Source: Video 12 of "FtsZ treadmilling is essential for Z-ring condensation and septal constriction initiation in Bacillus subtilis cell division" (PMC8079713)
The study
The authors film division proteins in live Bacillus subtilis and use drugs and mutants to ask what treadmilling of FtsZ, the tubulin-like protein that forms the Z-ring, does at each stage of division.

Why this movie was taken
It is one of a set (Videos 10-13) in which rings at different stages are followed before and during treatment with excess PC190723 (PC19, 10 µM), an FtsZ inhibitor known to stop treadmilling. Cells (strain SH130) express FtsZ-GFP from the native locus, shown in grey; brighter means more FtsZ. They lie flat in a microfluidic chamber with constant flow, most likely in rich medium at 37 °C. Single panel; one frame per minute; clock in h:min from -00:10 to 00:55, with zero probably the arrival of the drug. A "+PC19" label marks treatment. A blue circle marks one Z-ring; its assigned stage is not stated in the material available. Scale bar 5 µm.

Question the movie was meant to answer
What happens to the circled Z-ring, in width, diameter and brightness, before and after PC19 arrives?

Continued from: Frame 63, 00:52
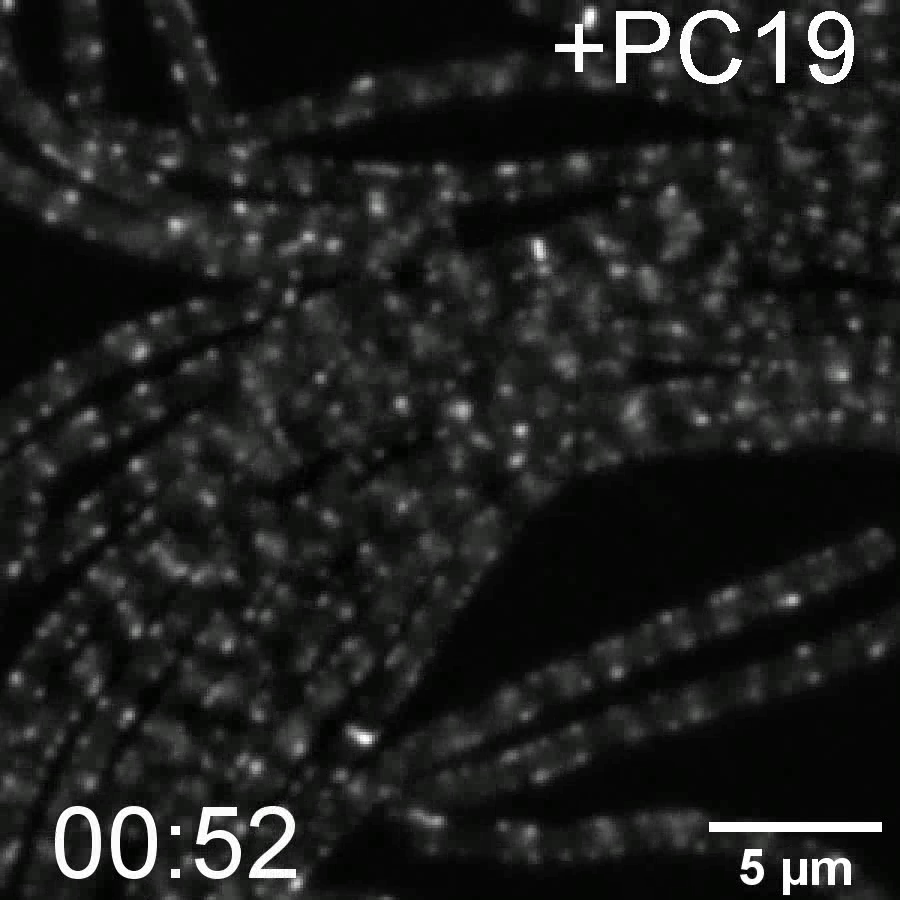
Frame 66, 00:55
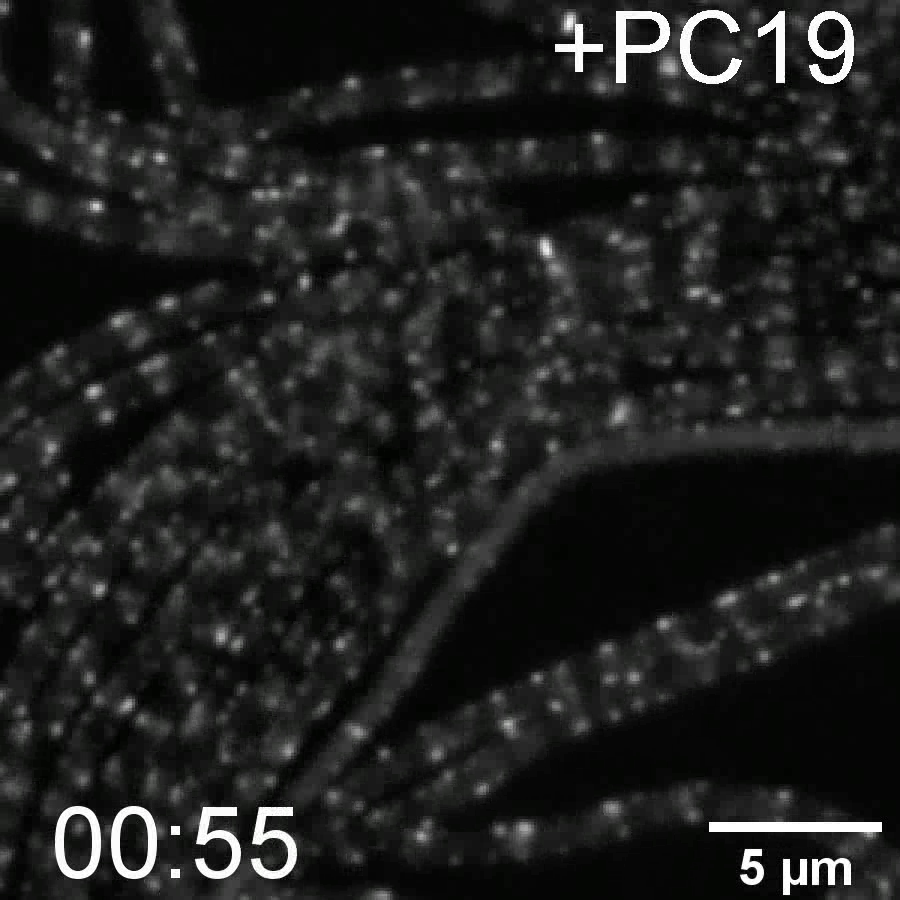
The upper-chain ring is still present at the end of the recording: its FtsZ remains a bright, short bar at 00:55, slightly smaller than at 00:47. It has narrowed from about 1 µm to less than 0.6 µm in nearly an hour, so its closure is slow rather than absent. Elsewhere FtsZ stays in foci and faint streaks, and no new bright ring has condensed.

The oblique bar in the filament below stays bright through 00:54. At 00:55 only a dimmer, compact focus lies slightly along from its place, next to a smooth, focus-free filament that now runs along the colony edge. Abrupt loss of FtsZ polymers from one filament is possible. More likely, flow swept a filament past, or the edge filament slid lengthwise and its foci smeared during exposure. The bar's disappearance is therefore not evidence of constriction or disassembly.

Overall, the circled ring, already condensed when drug arrived, stayed thin, brightened, narrowed to a spot and lost its FtsZ by about 00:41. A nearby condensed ring instead fell apart without constricting. Treadmilling thus seems needed to form and stabilise young rings, but not to finish constriction once under way.

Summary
FtsZ filaments, tethered to the membrane, normally treadmill around the cell's circumference. They pack into a tight Z-ring that recruits wall-synthesis enzymes, whose new septal wall divides the cell. Before drug (-00:10 to -00:01), untreated cells showed this cycle: patchy FtsZ tightened into thin bands within minutes, some bands shortened, and late rings dimmed as FtsZ left. The circled ring went from a weak, loose band to a thin one by about -00:04.

By 00:01, PC19 had turned the even FtsZ-GFP haze grainy, and foci soon filled the cells, probably as stabilised filaments formed wherever FtsZ was. Late septa losing FtsZ briefly brightened again. No new bright ring visibly matured through 00:55, and at least one condensed, full-width ring fell apart. Several others kept narrowing. The circled ring shrank to a short bar by 00:18 and a compact spot by 00:32, then lost its FtsZ from 00:38 to 00:41. Cells kept growing, so PC19 mainly blocked ring assembly. Treadmilling itself was not resolved; in other work PC19 arrests it within seconds (PMC10994842).

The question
The movie answers this clearly for the circled ring's FtsZ, but only partly for what it means for division. Before PC19, the band became thin (-00:10 versus -00:04) and its edge spots stayed about 0.7–0.75 µm apart. Afterward it stayed thin and gained roughly 40% in FtsZ signal by 00:08, while spot spacing fell from 0.70 to 0.64 µm by 00:08 and 0.57 µm by 00:14. It was a bar about 0.6 µm long at 00:18, changed little until 00:29, became a spot at 00:32, dimmed at 00:38 and was gone by 00:41. Constriction thus probably finished without treadmilling. A companion movie fits this: there a loosely spread ring met PC19 and stayed at full cell width, patchy, to 00:55. Small diameters are near the resolution limit, the brightest pixels are saturated, and septum closure is inferred.

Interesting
Condensed rings had different fates. The circled, far-left and neighbouring rings cleared by about 00:40–00:47. The upper-chain ring narrowed slowly from about 1 to 0.55 µm and remained at 00:55. One nearby full-width ring collapsed to a focus by about 00:08. Perhaps only rings with septal synthesis already engaged are held together and driven inward. The differences are clear, their cause uncertain. Tracking many rings with a wall-synthase marker and a fluorescent wall label would test this.

PC19 probably slows constriction without stopping it. Spot spacing fell from about 0.60 to 0.36 µm in 7–10 min in three rings mostly before drug, but in 10–19 min in four treated rings. Other work found the wall synthase PBP2B moving slower under PC19 (PMC10994842). Confidence is moderate: rings are few, sizes small, and cells not matched.

FtsZ left late septa within a few minutes although PC19 stabilises filaments. Tight curvature or loss of membrane anchors might detach or fragment them. I am fairly confident of the loss, but not of its mechanism. Two-colour imaging with FtsA, SepF or EzrA, plus photoconverted FtsZ, could show what leaves first.

Drug-treated FtsZ sometimes aligned into dim bands, arches or bars, then usually splayed or broke up (00:20–00:54); the longest-lived lay about where the collapsed ring had stood. Bundling may align filaments while treadmilling makes the band compact. Confidence is moderate, because cells tilt and overlap. Immobilised cells upright in microholes, with and without bundling proteins, would test this.

